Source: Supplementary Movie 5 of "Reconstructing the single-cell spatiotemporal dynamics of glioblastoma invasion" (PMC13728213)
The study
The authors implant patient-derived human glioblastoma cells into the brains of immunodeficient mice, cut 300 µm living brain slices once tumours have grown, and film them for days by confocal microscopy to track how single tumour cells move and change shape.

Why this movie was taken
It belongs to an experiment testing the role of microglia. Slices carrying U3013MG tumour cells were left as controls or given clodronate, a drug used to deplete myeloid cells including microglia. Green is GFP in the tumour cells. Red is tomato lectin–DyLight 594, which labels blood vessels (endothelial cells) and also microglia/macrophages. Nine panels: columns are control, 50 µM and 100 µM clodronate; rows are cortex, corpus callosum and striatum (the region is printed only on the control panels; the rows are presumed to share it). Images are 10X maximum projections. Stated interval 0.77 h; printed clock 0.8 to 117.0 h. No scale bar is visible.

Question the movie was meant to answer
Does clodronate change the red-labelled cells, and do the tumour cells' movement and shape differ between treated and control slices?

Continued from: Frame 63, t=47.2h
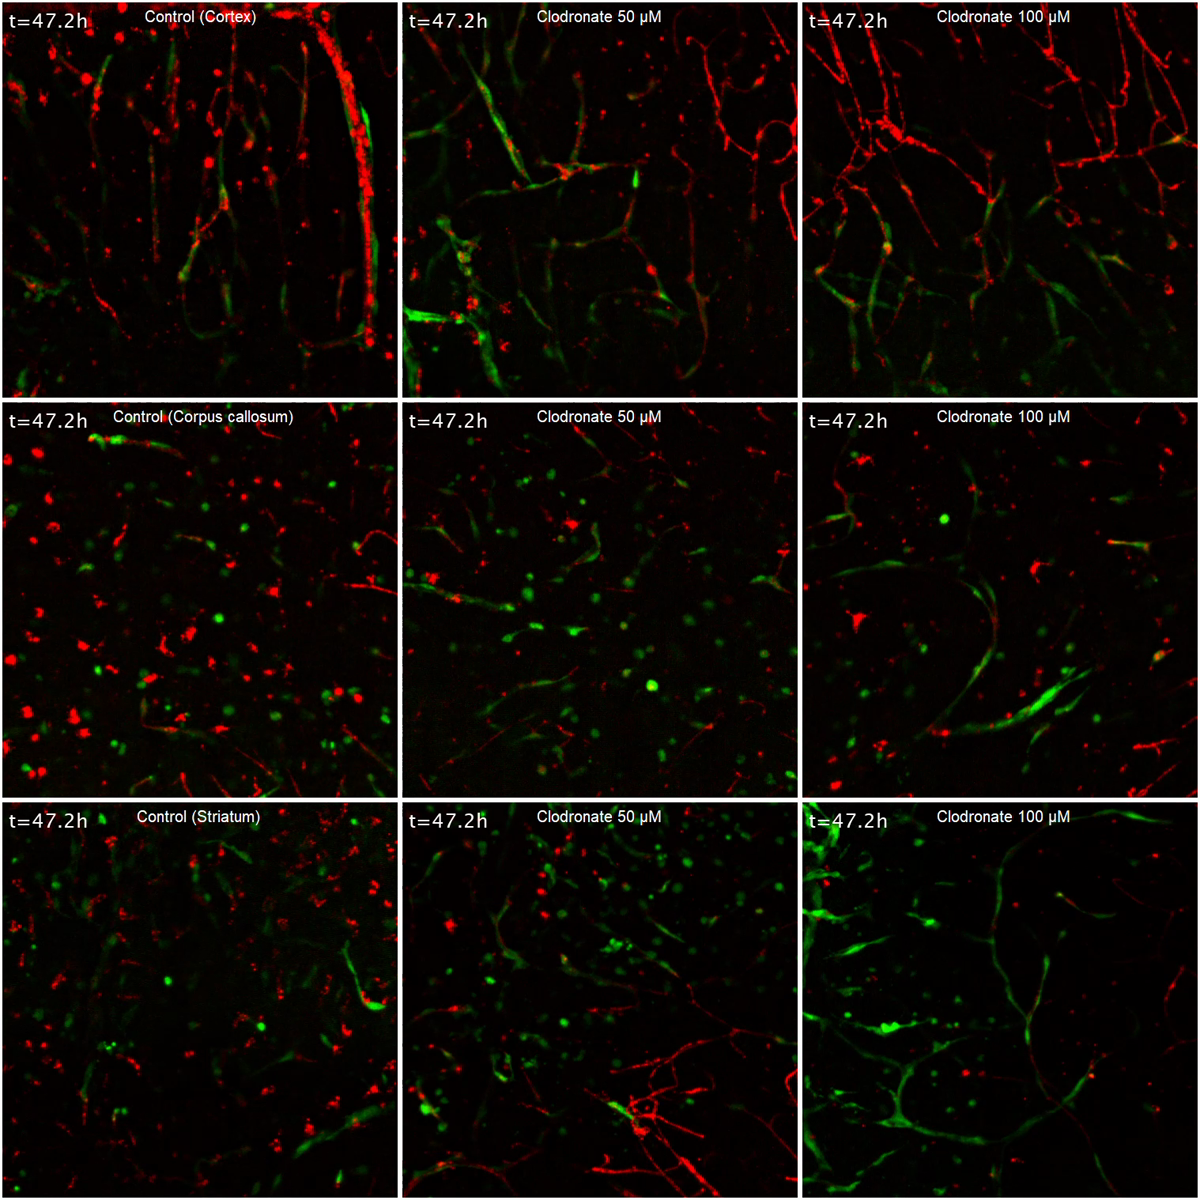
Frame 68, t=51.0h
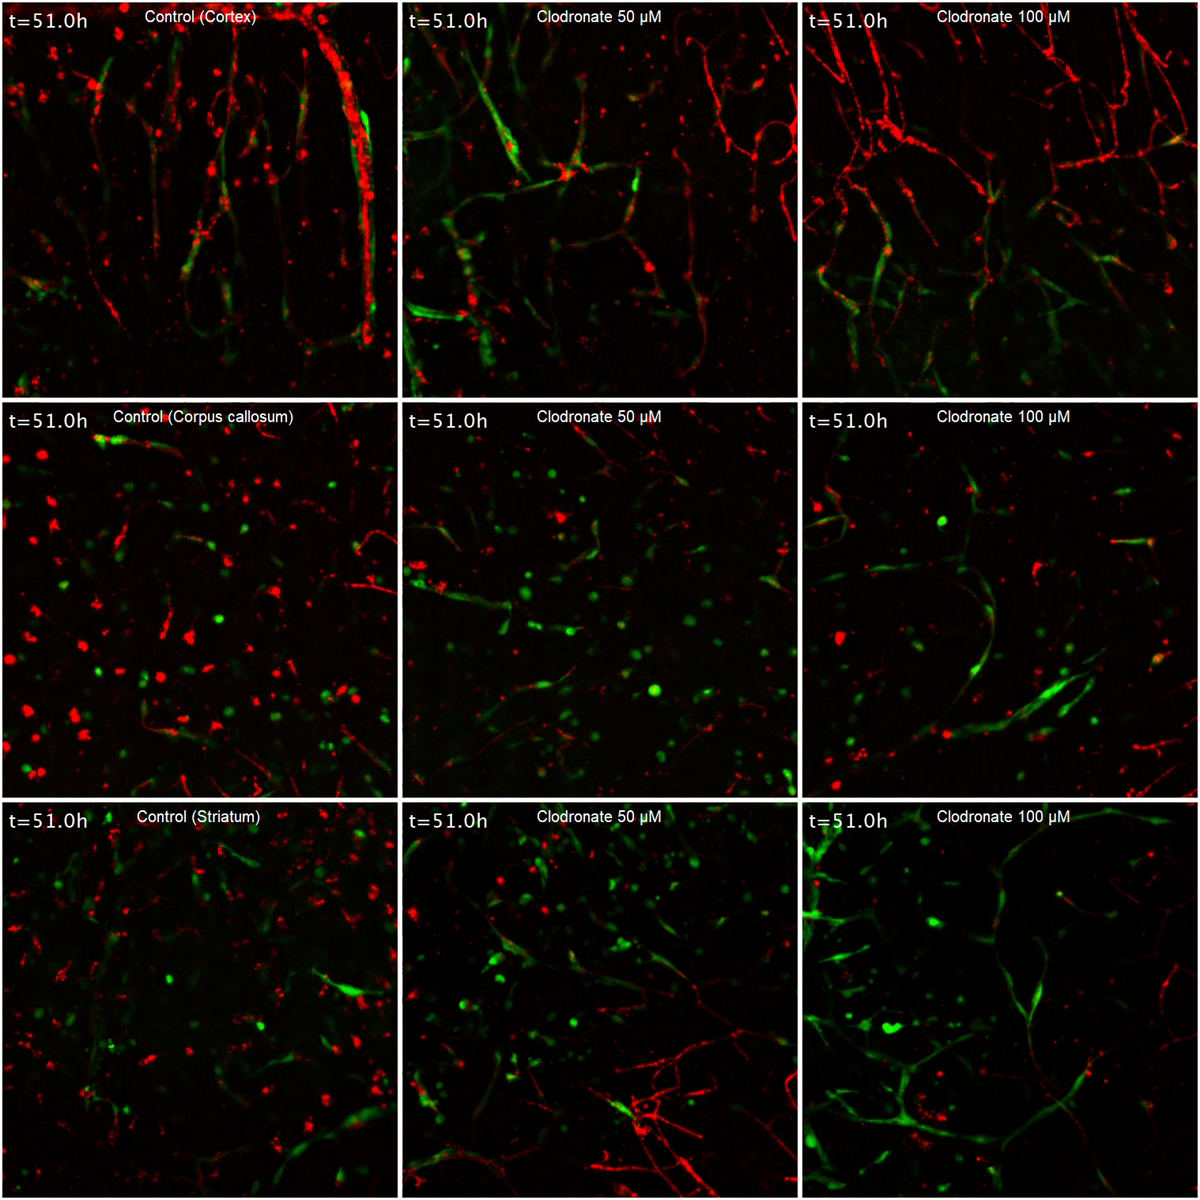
Tumour cells keep reorienting, again without needing the drug. In control striatum, the spindle that had put out a long process at 47.2 h has shortened it by 48.8 h, bunches into a compact body by 49.5 h, then stretches along a new, strongly rotated axis by 51.0 h. It has probably released its old front adhesions and rebuilt a leading edge elsewhere. At 100 µM, striatal spindles still occupy both arms of the fork, and the callosal bundle keeps its roughly parallel strands.

Several treated panels change abruptly between 48.0 and 48.8 h, probably from a shift in imaging depth, so the rounded tumour cells appearing in 50 µM striatum and the new lectin-positive cluster in 100 µM striatum do not establish division, detachment or recruitment.

The 100 µM callosal myeloid-like body had been creeping until 48.0 h; it lies elsewhere after that break, then becomes more compact and barely moves, so the jump itself cannot be counted as migration. It has rounded before, so this could be a pause rather than toxicity; control-callosum bodies persist too.

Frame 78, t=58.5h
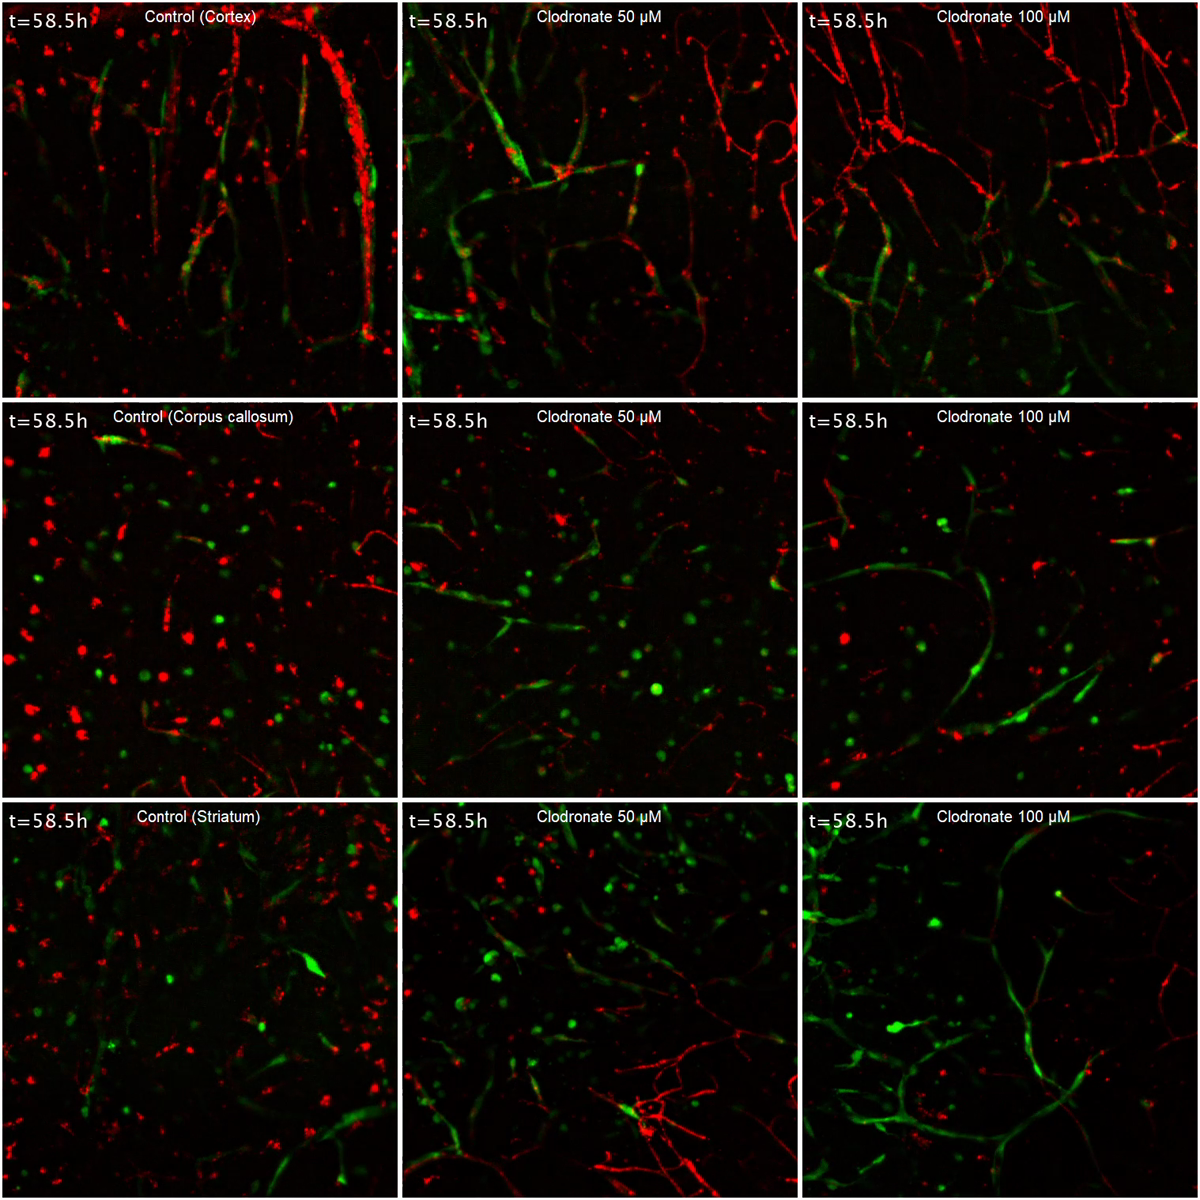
The tumour cells keep alternating between searching and migrating, and control cells do so without drug. In control striatum, the bright spindle shortens from about 53 h, becomes multipolar by 56.2–57.0 h, then resolves into a compact, tapered cell on a changed axis by 58.5 h. Its small net displacement suggests that competing fronts, probably driven by Rac and actin, make it explore locally rather than follow one guide.

Cells on vessels travel more directly. In control cortex, a bright cell has shifted along the large vessel, and in the 100 µM striatum, tumour cell bodies move from one fork arm toward the junction, so traffic there is not purely outward. In 100 µM callosum, GFP rejoins into a nearly continuous line along the curved vessel by about 55 h, while the parallel bundle thins. A row of compact cells in 50 µM callosum becomes a thin, forked strand.

Compact lectin-positive bodies persist in control and 100 µM callosum; one at 100 µM is rounder, but survival at this stage still argues against complete depletion.

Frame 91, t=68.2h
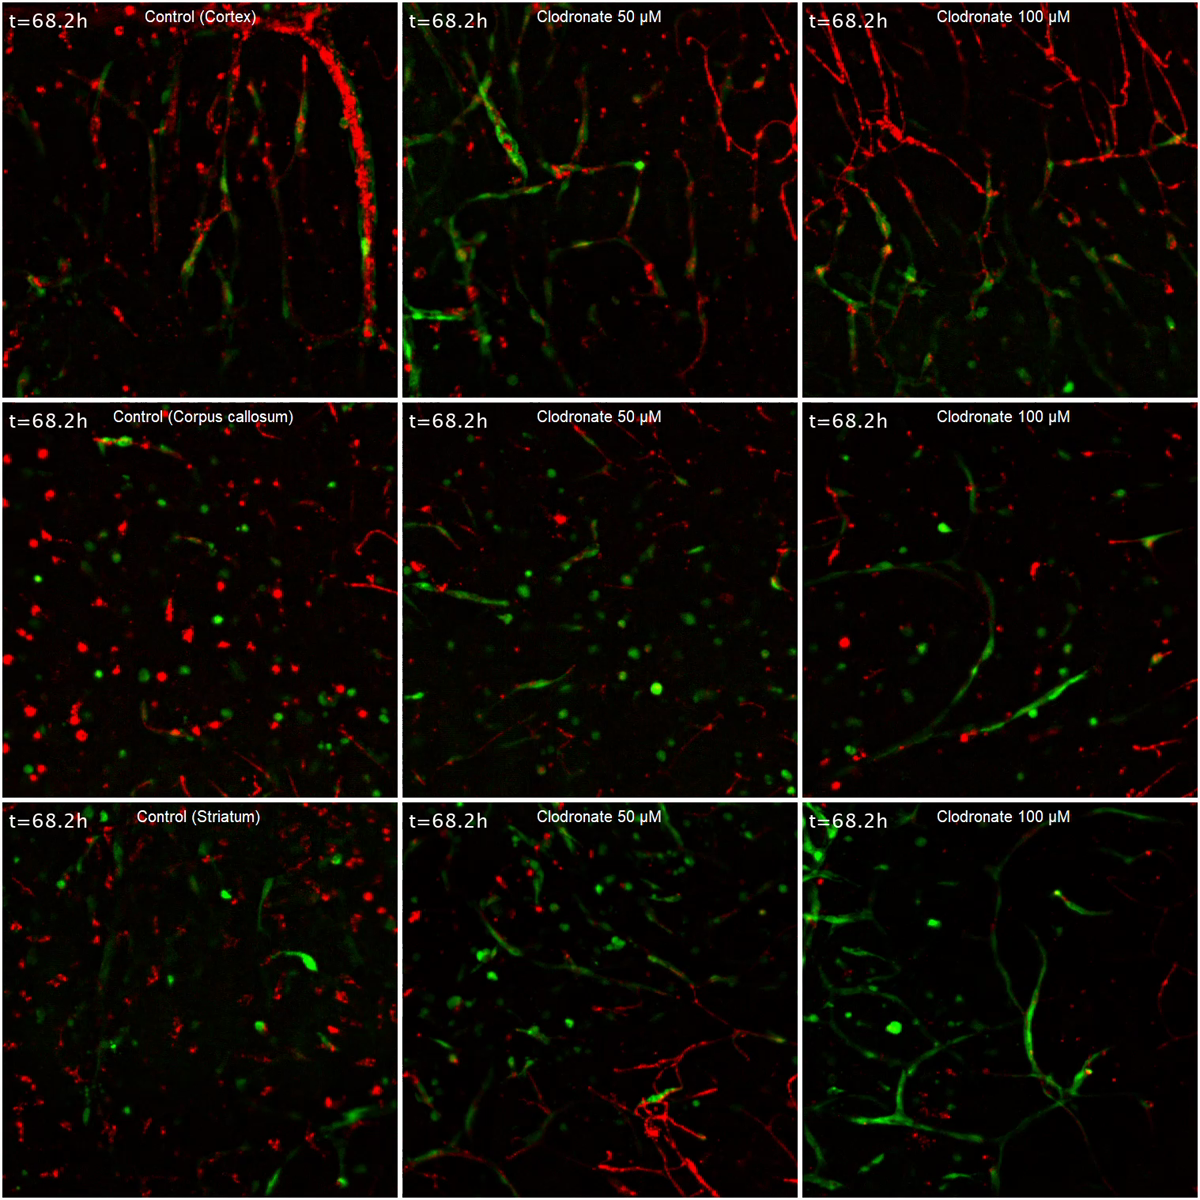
A tumour cell at 50 µM now shows sustained directed migration, so myeloid-targeting drug has not abolished long-range movement. In the callosum, the forked end of the strand resolves by about 61.5 h into a separate short spindle, which glides steadily and obliquely away through 68.2 h. No continuous lectin-positive vessel marks its path, so it may be following myelinated fibres, although a weakly stained or out-of-plane capillary remains possible.

The control striatum spindle instead keeps its body nearly in place while its process shortens, regrows and finally curves sideways, probably because no front gains enough traction to pull the body forward.

In the 100 µM striatum, an elongated cell rounds up after about 61.5 h, while a compact one nearby extends a spindle-shaped process. Rounding could reflect lost adhesion, a pause or preparation for mitosis; no division is visible.

Myeloid-like cells are diverging between conditions. Larger compact lectin-positive bodies in control striatum have roughly doubled since the first hours (about 12 to 27), while treated striata hold about 7 at 50 µM and 2 at 100 µM, without such a rise. Control cells may be accumulating, or simply taking up more lectin; the drug, or a difference between slices, may explain their absence elsewhere.

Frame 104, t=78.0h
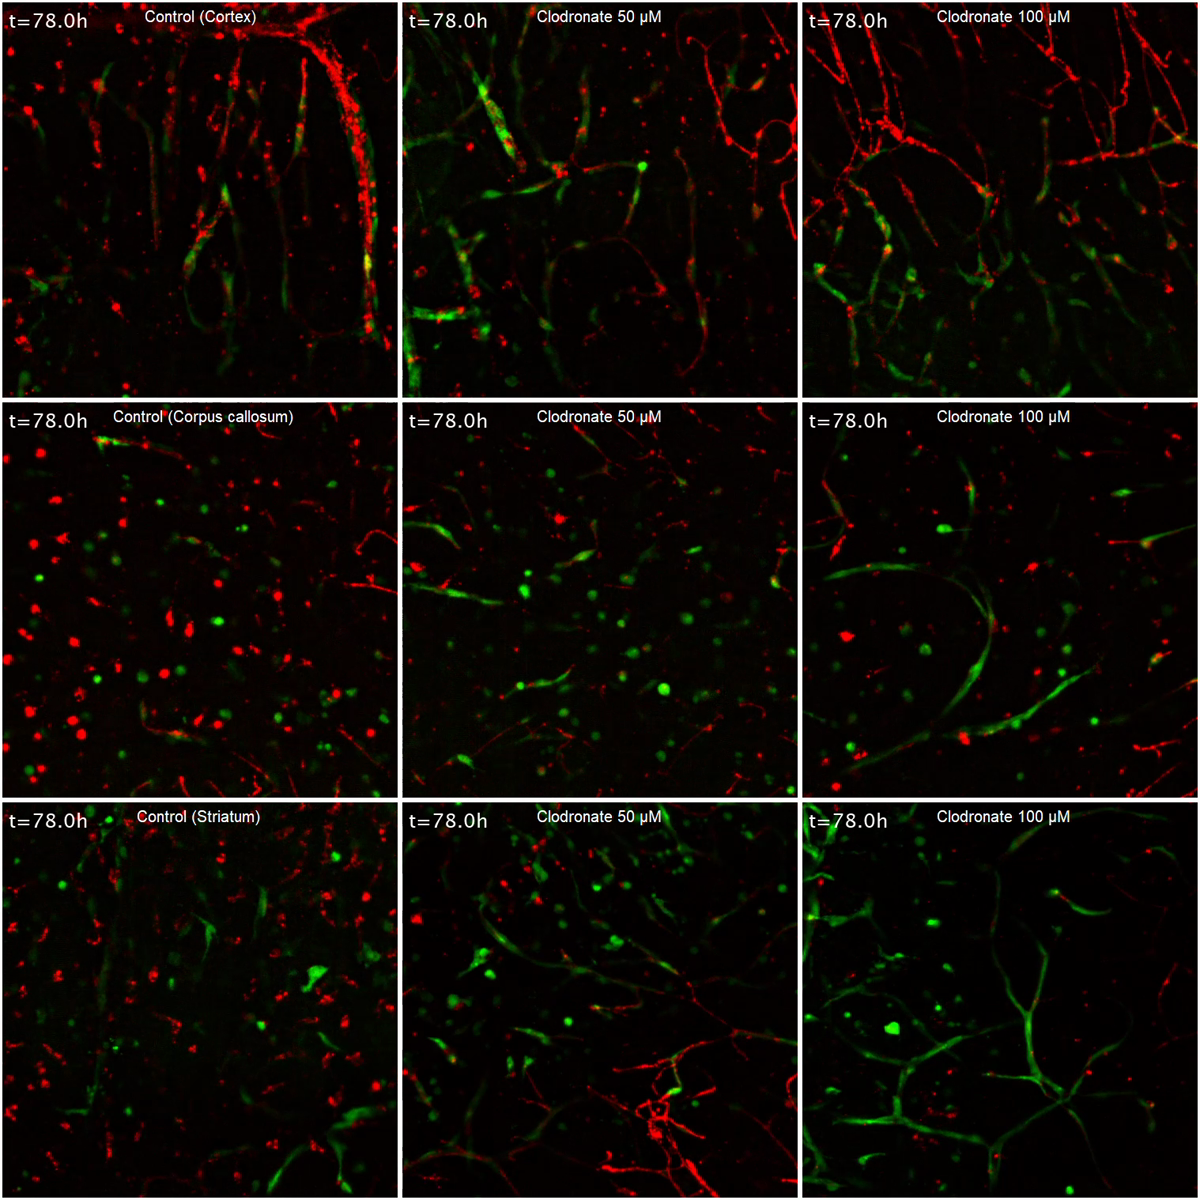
Control tumour cells now show that a rounded form can be temporary. In control striatum, a compact GFP-positive cell near the bright spindle begins stretching by 69.8 h, is thin and elongated by 71.2 h, and becomes a three-cornered cell displaced from its start by 72.8 h. My suggestion that rounded cells there could be dying therefore does not apply to all of them. The bright spindle again withdraws its process by 71.2 h, stretches along another axis by 75.0 h and becomes lobed by 78.0 h, still with little net displacement.

The directed 50 µM callosal migrant changes course. At the edge of the field the spindle that left the forked strand rounds up at about 69–70 h, then polarises by about 71 h in a sharply different direction and moves steadily past several rounded, stationary neighbours. It has probably dismantled one front and built another, perhaps where its fibre or unstained capillary met a second one. In the 100 µM striatum, GFP thins along the heavily occupied vessel but appears in finer branches beyond the fork, consistent with cells redistributing outward.

Compact lectin-positive bodies remain abundant in control callosum and present at 100 µM, again without progressive loss.

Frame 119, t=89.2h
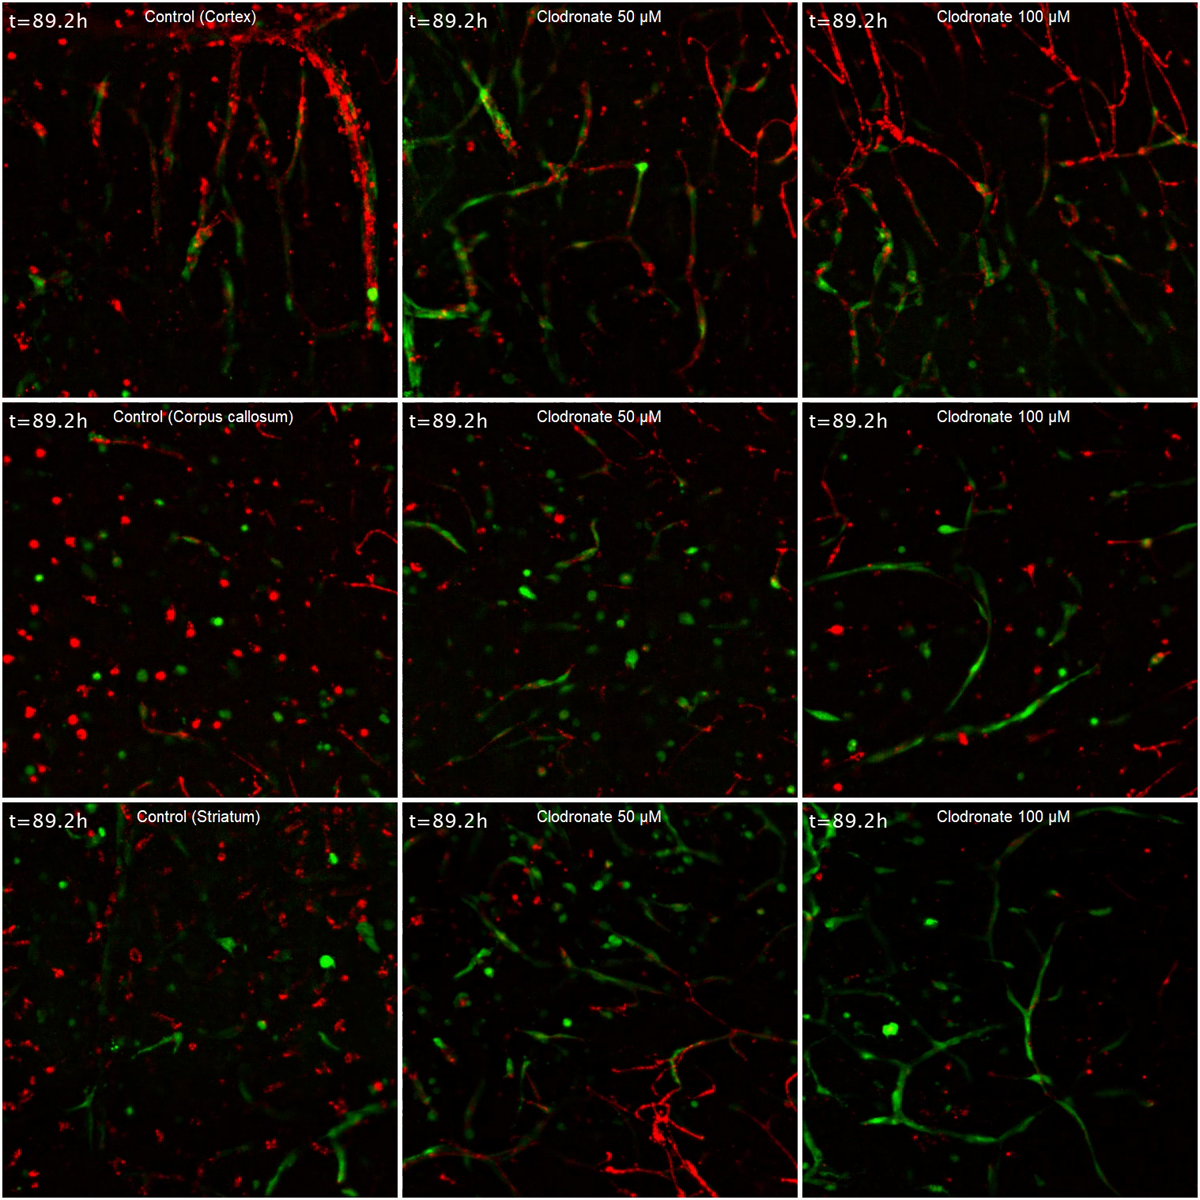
Control tumour cells are moving directionally through striatum without drug. The neighbour of the bright spindle that left its rounded form near 70 h stretches out by about 82.5 h, glides well away by 85.5 h and spreads a branched front by 89.2 h, as if its guide had ended or offered several routes. A second neighbour stretches over the same hours, shifts only a short way and also ends branched. The bright spindle bends, stretches and shortens before becoming almost spherical at 89.2 h. It has probably dismantled its front adhesions and raised cortical tension, which could mean a pause, entry into mitosis or stress; no division is visible.

Treated cells also keep travelling. In 50 µM callosum, the cell that turned earlier becomes three-cornered near a vessel at about 79.5 h, then sets off again and glides out of view by about 88 h. In the 100 µM striatum, GFP strengthens along a branch beyond the fork junction while another thins, consistent with cells changing routes.

Most compact lectin-positive bodies in control callosum now hold position, after a gradual slowing since the first day, so their persistence alone no longer proves viability. Some remain at 100 µM; depletion is still unproven.

